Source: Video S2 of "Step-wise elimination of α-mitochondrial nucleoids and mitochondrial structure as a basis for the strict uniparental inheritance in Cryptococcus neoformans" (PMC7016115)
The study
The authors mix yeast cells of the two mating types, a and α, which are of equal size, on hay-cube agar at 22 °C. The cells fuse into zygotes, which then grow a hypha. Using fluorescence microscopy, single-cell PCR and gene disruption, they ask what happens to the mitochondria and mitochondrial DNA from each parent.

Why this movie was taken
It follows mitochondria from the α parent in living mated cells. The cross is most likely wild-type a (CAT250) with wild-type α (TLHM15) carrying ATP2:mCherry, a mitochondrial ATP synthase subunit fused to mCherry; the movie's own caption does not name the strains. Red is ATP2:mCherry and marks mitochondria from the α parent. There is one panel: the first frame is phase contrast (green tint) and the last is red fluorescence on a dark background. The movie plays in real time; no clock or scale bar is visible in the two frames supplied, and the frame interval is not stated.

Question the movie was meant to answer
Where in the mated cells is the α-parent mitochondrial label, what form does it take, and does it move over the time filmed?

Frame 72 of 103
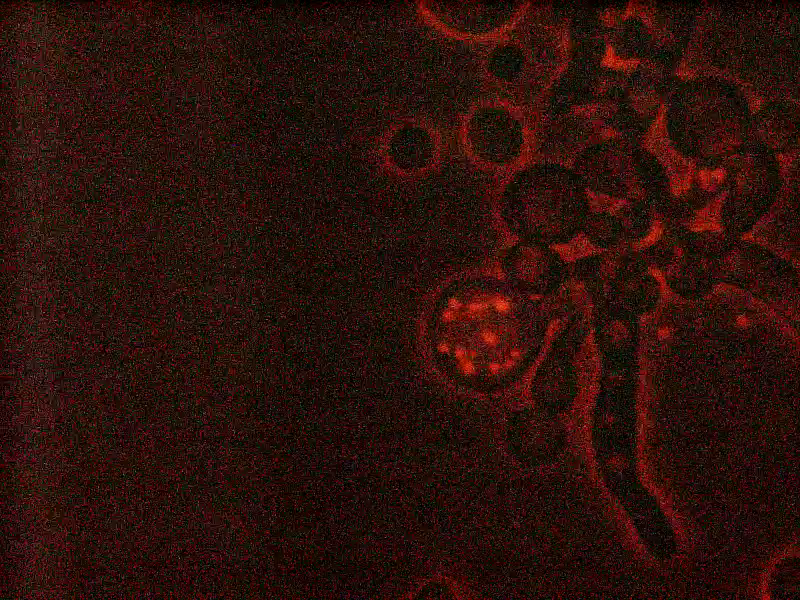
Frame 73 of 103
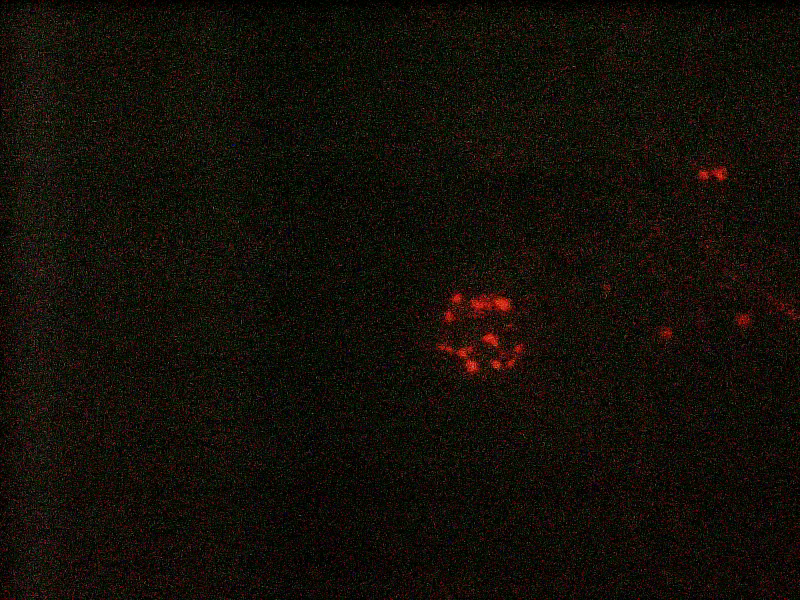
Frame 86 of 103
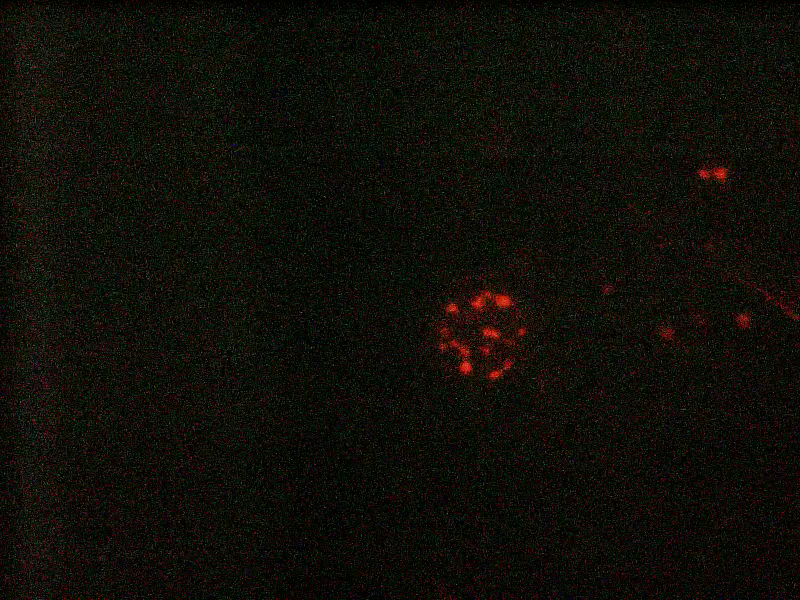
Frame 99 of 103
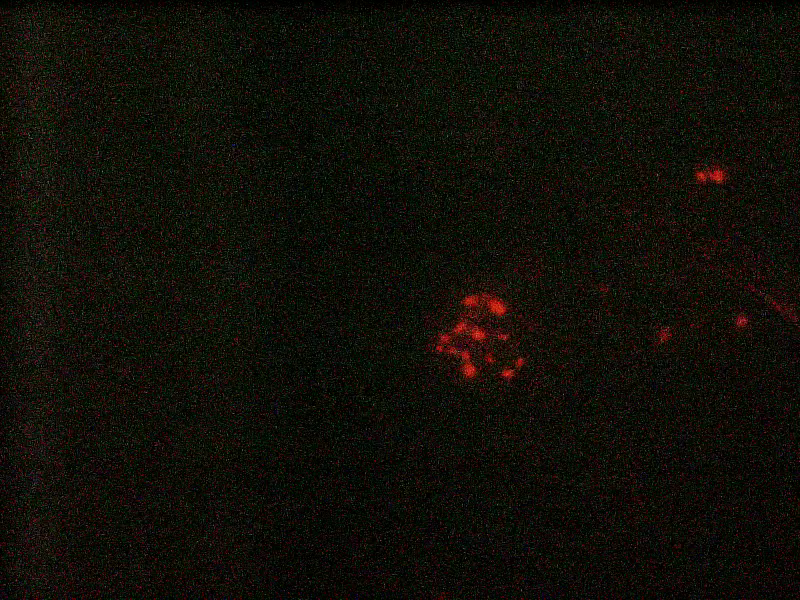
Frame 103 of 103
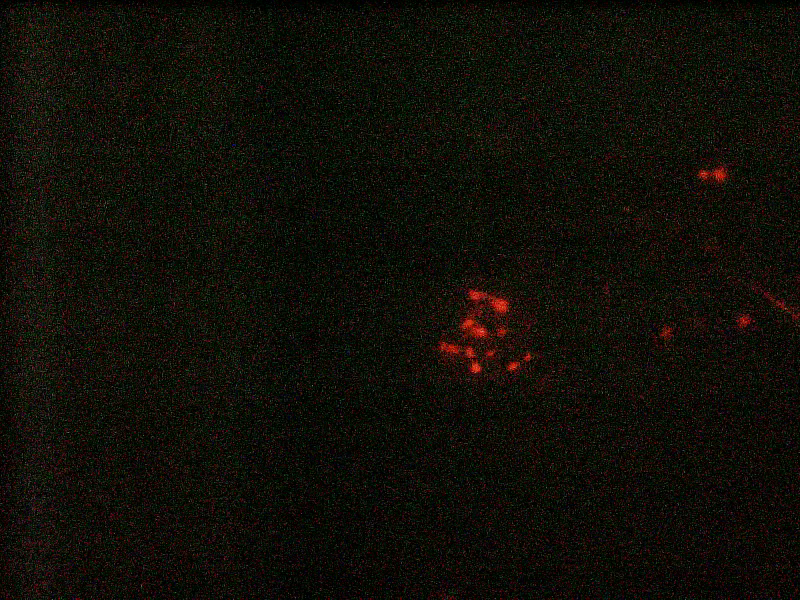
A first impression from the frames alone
The hypha lacks even newly made ATP2:mCherry, which exclusion of α mitochondria alone does not predict. Seen: once transmitted light is gone, the hypha has no distinct labelled bodies although it has dense cytoplasm. Established: ATP2 is nuclear-encoded, and a mating hypha normally carries a nucleus from each parent. Inference: if this hypha holds the tagged α nucleus and expresses the fusion, new protein should reach whatever mitochondria are there, including those from the a parent. A dark hypha could mean low expression, protein or mRNA kept near old mitochondria, dim label below noise, no tagged α nucleus, or a hypha that belongs to another mating pair. The absence therefore says less about organelle entry, and perhaps more about expression or cell connections.

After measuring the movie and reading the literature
One dark mating hypha; cause already questioned
One fungal filament beside a brightly labelled cell shows no distinct tagged mitochondria, only a trace of red near 4% of the bright cell's level, but the movie cannot tell whether newly made protein fails to appear there, and a published review had already warned that this kind of tag blurs the question.

The tests that this idea needs cannot be run: nothing in the files shows whether this hypha has the tagged nucleus, makes the tagged protein, or joins the bright cell.

A mating hypha of Cryptococcus should carry a nucleus from each parent. If the α nucleus makes tagged ATP2, new protein should enter whatever mitochondria are present. The first reader saw that one hypha was dark and asked whether keeping α mitochondria out can explain it.

What is seen: one hypha, in one movie, has no distinct labelled bodies. Pasting the bright cell's own pattern into empty areas shows that structured label at a twentieth of its brightness would have stood out by its peaks at all 69 positions, though by its mean at only 75%. The hypha is not quite empty. It exceeds all 69 empty positions by a small amount, near 4% of the bright cell, although a second background test was less clear. This trace is mainly red and follows the vacuoles, not the dense cytoplasm. That could be a little degraded material or autofluorescence. Nor are all hyphae here dark: the one at the right carries puncta and a bright streak.

The bright cell is a poor yardstick. The authors place its label inside a vacuole, where old protein may build up. None of five free yeast cells comes near its brightness, so the field offers no standard for live expression. Crossing tubes hide whether the two structures are one zygote.

The source figures show two further zygotes with nearly dark filaments when α carries the tag; one has filament mitochondria stained by Rhodamine 123, the other has a very faint red patch at its nucleoids. When a carries the tag, four of four hypha-bearing zygotes shown have red hyphae. Either the tagged gene is active in hyphae, which makes the α-tag darkness puzzling, or the red is old protein carried in with a mitochondria. These figures are chosen examples and cannot separate the two.

The source text does not raise the point, but a 2020 review of this work does: new Atp2 or Hem15 from either nucleus should reach both parents' mitochondria, so imaging must allow for it. What is left as new is a brightness bound for one hypha.

I commit to unlabelled a mitochondria with too little new tagged protein to see (about 60%), then a separate mating pair or missing nucleus (20%), dim new protein (13%), and parent-specific silence or local retention (7%). The sighting stands for this hypha. The inference is a fair caution, already in print, which this movie cannot decide.

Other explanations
1. The hypha belongs to another mating pair or lacks the tagged nucleus (about 20%). For: tubes cross at about (600-680, 230-300) and no continuous path can be traced. Against: Fig 3C puts both under 'Zygotes', and nearly dark filaments occur in the 2 clearer α-tag zygotes. Tests needed: wall stain, nuclear marker; neither exists.
2. New protein is present but too dim or out of focus (about 13%). For: red-dominated trace of about 4% in this hypha; faint red patch in Fig 1C g. Against: in this hypha the trace follows vacuoles rather than cytoplasm, which fits a little degraded material or autofluorescence better.
3. Protein or mRNA stays near its own nucleus or parental mitochondria, or the α copy is silent in the dikaryon (about 7%). For: contrast between the two crosses. Against: old a-derived label gives the same contrast; faint red in Fig 1C g and the labelled right-hand hypha sit poorly with full silence; never tested.
4. Exclusion of α mitochondria while new tag is made and freely imported. This predicts a visibly red hypha, so it fails for this hypha only if it has the tagged nucleus and enough expression, both unknown. This is the reader's logical point, and it holds only on those conditions.

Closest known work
Nearest, opened: PMC7559238, a review of mitochondrial inheritance in C. neoformans that discusses this source paper. It states that nuclear-encoded Atp2 or Hem15 is first made in the cytosol and that after fusion new protein from either nucleus should reach mitochondria of both parents, so time-lapse imaging around fusion is needed. Same: organism, tag and core argument. Left as new: only a measured bound for one hypha, and the remark that the two crosses shown differ; no new mechanism. It also cites Sun et al. 2020 (Hem15-GFP), which my search did not find open.
PMC6829665 (opened by keyword passages): in fission yeast zygotes, Cox4-labelled mitochondria of the two parents stay apart although Mcp5 from one parent reaches both poles. Same: nuclear-encoded tags stay with one parent's organelles. Different: species, known tether, no hypha.
PMC7016115 (opened): the source.
PMC8412948 (not opened): Cryptococcus crosses in which one parental nucleus can be missing at the basidium; a lead only.
PMC4326477 (not opened): Ustilago mitophagy mutants keep uniparental inheritance.

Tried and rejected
- Hidden mitochondrial network: 28-frame averaging gave only a trace, following vacuoles rather than dense cytoplasm.
- Hypha fully free of red: not supported; it exceeds 69 of 69 empty positions in mean and peak, though not every site in the fitted-background test.
- All hyphae in the field dark: rejected; the right-hand one is labelled.
- Residual transmitted light: correlation 0.07 inside the hypha, about -0.4 outside.
- Bleaching: labelled objects steady over frames 76-103; earlier frames not measurable because of transmitted light.
- Split-half texture: 0.20, within the empty range (95th percentile 0.47); uninformative.
- Tracing hypha to swollen cell: failed.
- Video S1 as control: no fluorescence.
- Search for nucleus-limited mitochondrial protein in hyphae: nothing close.

